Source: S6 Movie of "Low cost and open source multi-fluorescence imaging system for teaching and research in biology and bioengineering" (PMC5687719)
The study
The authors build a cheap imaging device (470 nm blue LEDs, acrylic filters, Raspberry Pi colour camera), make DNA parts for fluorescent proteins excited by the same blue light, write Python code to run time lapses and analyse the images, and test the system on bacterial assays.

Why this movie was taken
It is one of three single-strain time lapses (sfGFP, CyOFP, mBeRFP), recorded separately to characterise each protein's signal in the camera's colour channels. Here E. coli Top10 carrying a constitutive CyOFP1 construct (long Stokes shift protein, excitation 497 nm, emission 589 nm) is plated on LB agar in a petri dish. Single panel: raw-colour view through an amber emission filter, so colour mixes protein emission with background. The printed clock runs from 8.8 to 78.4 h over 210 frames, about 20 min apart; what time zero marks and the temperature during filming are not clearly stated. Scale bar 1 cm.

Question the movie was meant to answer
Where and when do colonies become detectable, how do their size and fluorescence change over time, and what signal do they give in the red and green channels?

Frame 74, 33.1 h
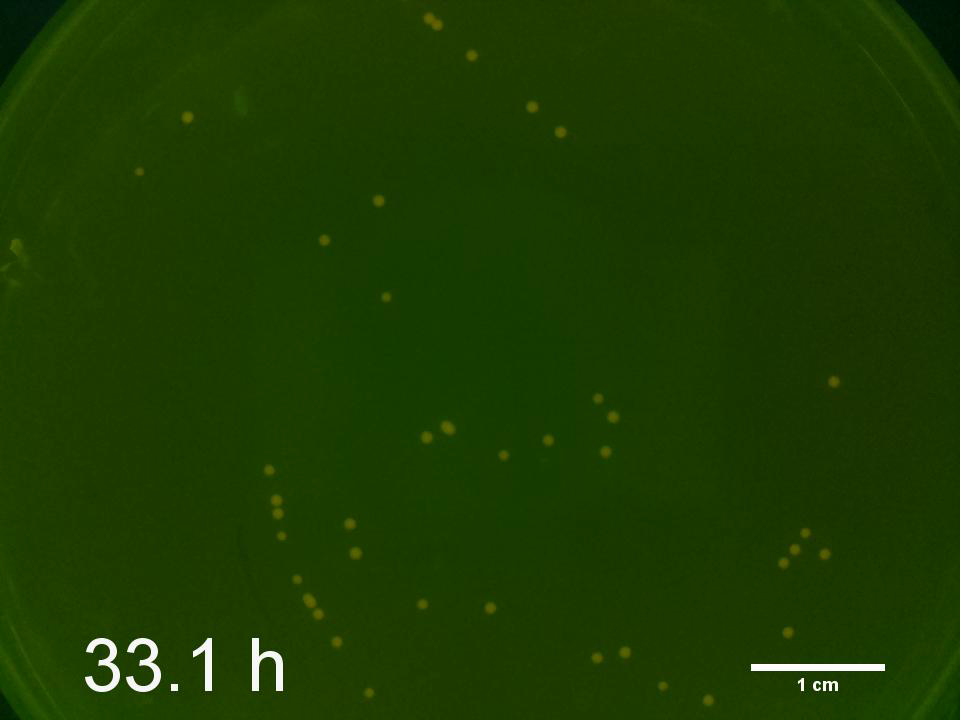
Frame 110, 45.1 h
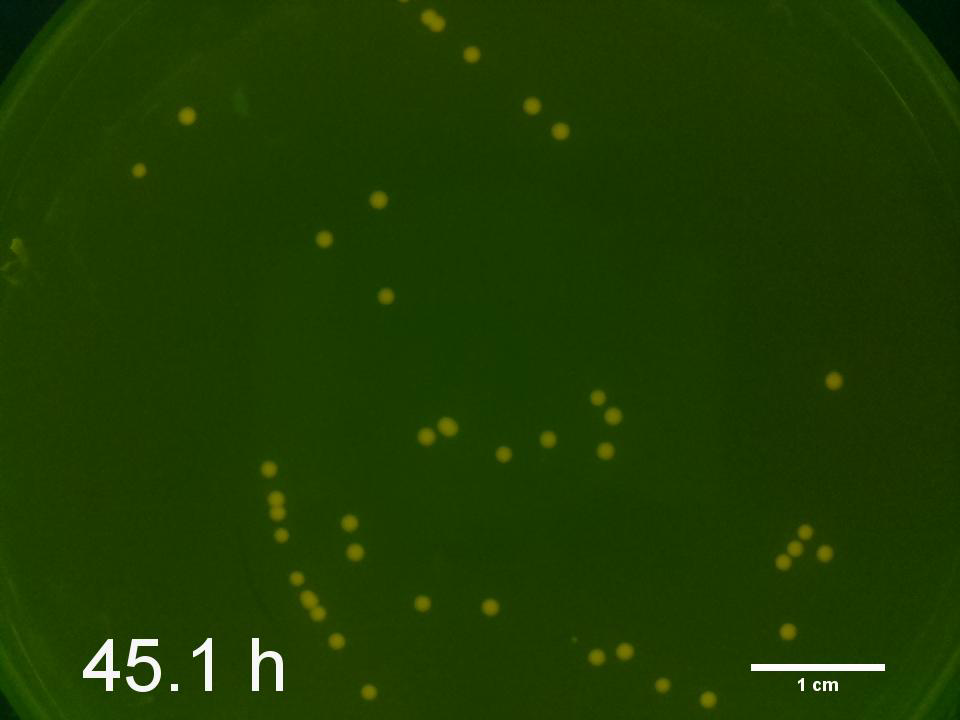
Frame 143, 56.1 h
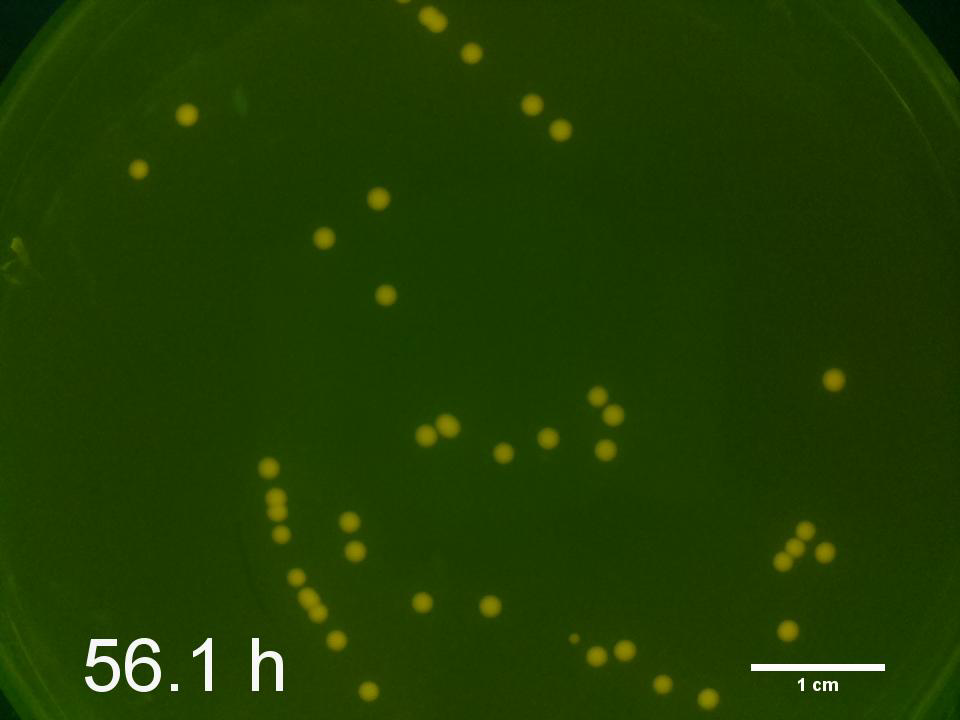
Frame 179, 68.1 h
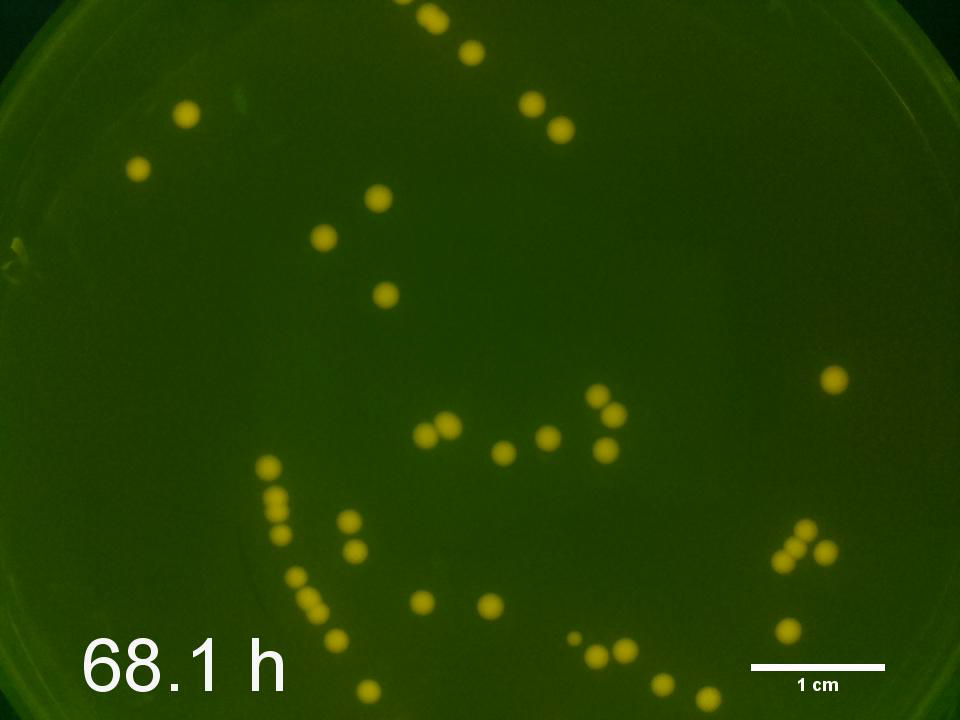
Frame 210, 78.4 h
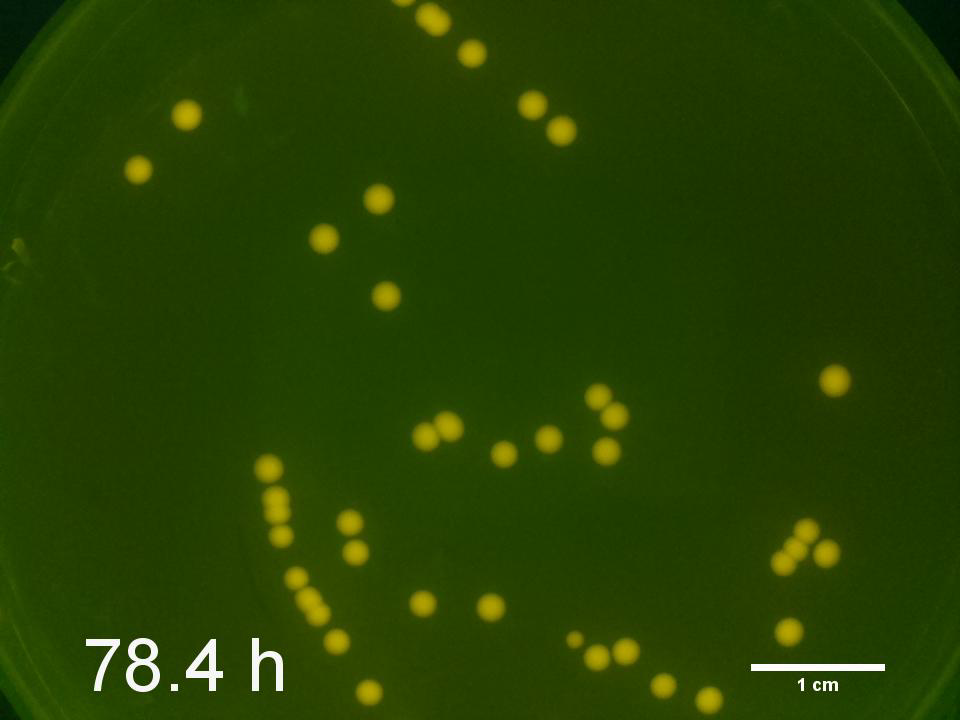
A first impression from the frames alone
A fluorescent clone emerges about 23-24 h late beside an established colony. Frames: the agar is blank here until about 40 h. A point then brightens in place, doubling every 2-2.5 h as the first clones did at emergence, and reaches about 1.4 mm by the end. Inference: if its growth to detection took as long as in the other clones, its effective start was near 16-17 h on the clock or later. It then grew about 1 mm from a colony edge, so that agar still supported early growth. A plasmid-free satellite is disfavoured because the clone makes CyOFP1. A long-lagging or damaged founder, a cell carried from the neighbour by moisture, slow growth before detection, or a slow variant that recovered all remain possible. It is a single case.

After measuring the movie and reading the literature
One bacterial colony appears a day late
On a plate where 39 other measured colonies became visible within about seven hours of each other, one more of the same strain appeared about 23 hours after the typical colony, brightened at a normal rate at first and ended smaller; a founding cell that started growing about a day late is the likeliest but untested reason.

The late colony is real; its cause is untested. Nobody filmed its founder, no restreak exists, and temperature and time zero are unstated.

Thirty-nine measured CyOFP1 colonies cross a fixed red threshold between 15.4 and 22.1 h. One more, about 2 mm from an established colony, crosses at 40.1 h, 22.7 h after the median and 18 h after the slowest; integrated signal agrees. Averaging frames finds nothing there through 28 h and a first trace at about 34-36 h, so a faint slow point at 20 h was not simply missed. Cropped frames show a fixed spot growing in place.

At first it behaves like its siblings. Its faint rise lies within the range of 22 siblings, though near the top 6-8 h before threshold. It doubles in 2.5-2.9 h, within range, has normal diameter 15 h after emergence, and has the CyOFP1 red/green ratio. Then it falls behind: 1.13 mm at 35 h after emergence, below all 24 siblings compared (1.30-1.40 mm). Siblings with equally close neighbours were 1.31-1.34 mm, so neighbour distance alone does not explain this. Older neighbours, ageing agar or a mild growth defect could.

The best explanation is a founder with a very long lag, about 0.6. The reader's start of 16-17 h on the clock rests on unknown conditions; safer is about 18-25 h behind its siblings, if early growth was equal. Late transfer of a cell and slow early growth remain open.

It is not a single case. One of four other movies, sfGFP, holds a clear latecomer at about 48 h against a median of 15 h, 2.3 mm from a neighbour. But it doubles in 4.9 h, slower than all 29 siblings, and its earlier blank is less clean. So only one of two latecomers shows normal growth after a delay, and they need not share a cause. The S8 mixed plate has a milder case. Nearness to neighbours is unproven: about 10% of random sites are as close on each plate, and colonies are clustered.

The paper rings this colony in Fig 6A and does not discuss its delay in the text read. Nearest known work is ColTapp: appearance time reads out single-cell lag, with long tails. Heterogeneous waking of E. coli is known; waking by neighbours' products is known in liquid but was not detectable in LB. What is new is only this instance. It would matter only if many plates showed latecomers closer to neighbours than founders are to each other.

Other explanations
1. Cell carried later from a neighbour by moisture or handling: about 0.17. For: 2 mm from a colony of the same strain; S5 and S8 latecomers are also near colonies. Against: single spot, no smear or group. Needs founders filmed from plating; cannot be run.
2. Slow growth before detection, or a slow variant: about 0.15. For: late size deficit here; S5 doubles in 4.91 h (29 siblings 1.84-3.35 h); 6-8 h faint values are near the top of the sibling range. Against: doubling and faint rise are within range. Needs a restreak.
3. Neighbour growth woke the cell or made the site permissive: about 0.05. For: 2 of 2 strong latecomers lie 2.0-2.3 mm from a colony; conditioned medium wakes E. coli in liquid. Against: about 10% of random sites are as close on each plate, and 31% (S6, n=45 objects including a few digits) and 7% (S5, n=29) of ordinary colonies are; the same paper finds no detectable effect in LB.
4. Artefact or contaminant: about 0.02. Against: smooth rise over 115 frames, CyOFP colour ratio.
5. Plasmid-free satellite: excluded as a plain case because it is fluorescent.

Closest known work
Nearest: PMC7528005 (ColTapp; passages opened). Same: appearance time is a proxy for single-cell lag, heterogeneous lag gives long tails of small colonies, neighbours limit later growth. Differs: S. aureus, many plates, rifampicin used to widen lag. It cites ScanLag, not opened.
PMC9123444 (Scan4CFU; opened): almost all wild-type E. coli colonies emerge in 5-8 h; no day-late colony in the passages read.
PMC4822139 (opened): heterogeneous growth resumption in E. coli, many cells with long lag; single cells and liquid culture.
PMC6888817 (opened): neighbour growth products wake dormant E. coli; liquid, not detectable in LB.
PMC4910995 (small colony variant; abstract only).
Left as new: only this instance, one CyOFP1 colony about 23 h late with an ordinary early growth curve, plus one sfGFP colony about 33 h late. No new mechanism.

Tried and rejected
First automated onset scan was spoiled by plate rim, scale bar and digits; replaced in a check, where S6 entries at (91-141,639) are still clock digits. S7 detections with z about 3 are mostly near or in clusters, where local contrast reads late; one region viewed was already present at frame 40. A search for further faint late spots gave rim noise, the two latecomers, edge colonies and merged pairs; not all hits were inspected by eye. Nearness test not significant and confounded by plating pattern. Neighbour distance alone did not explain the size deficit. Searches for neighbour-induced late E. coli colonies found no direct match.

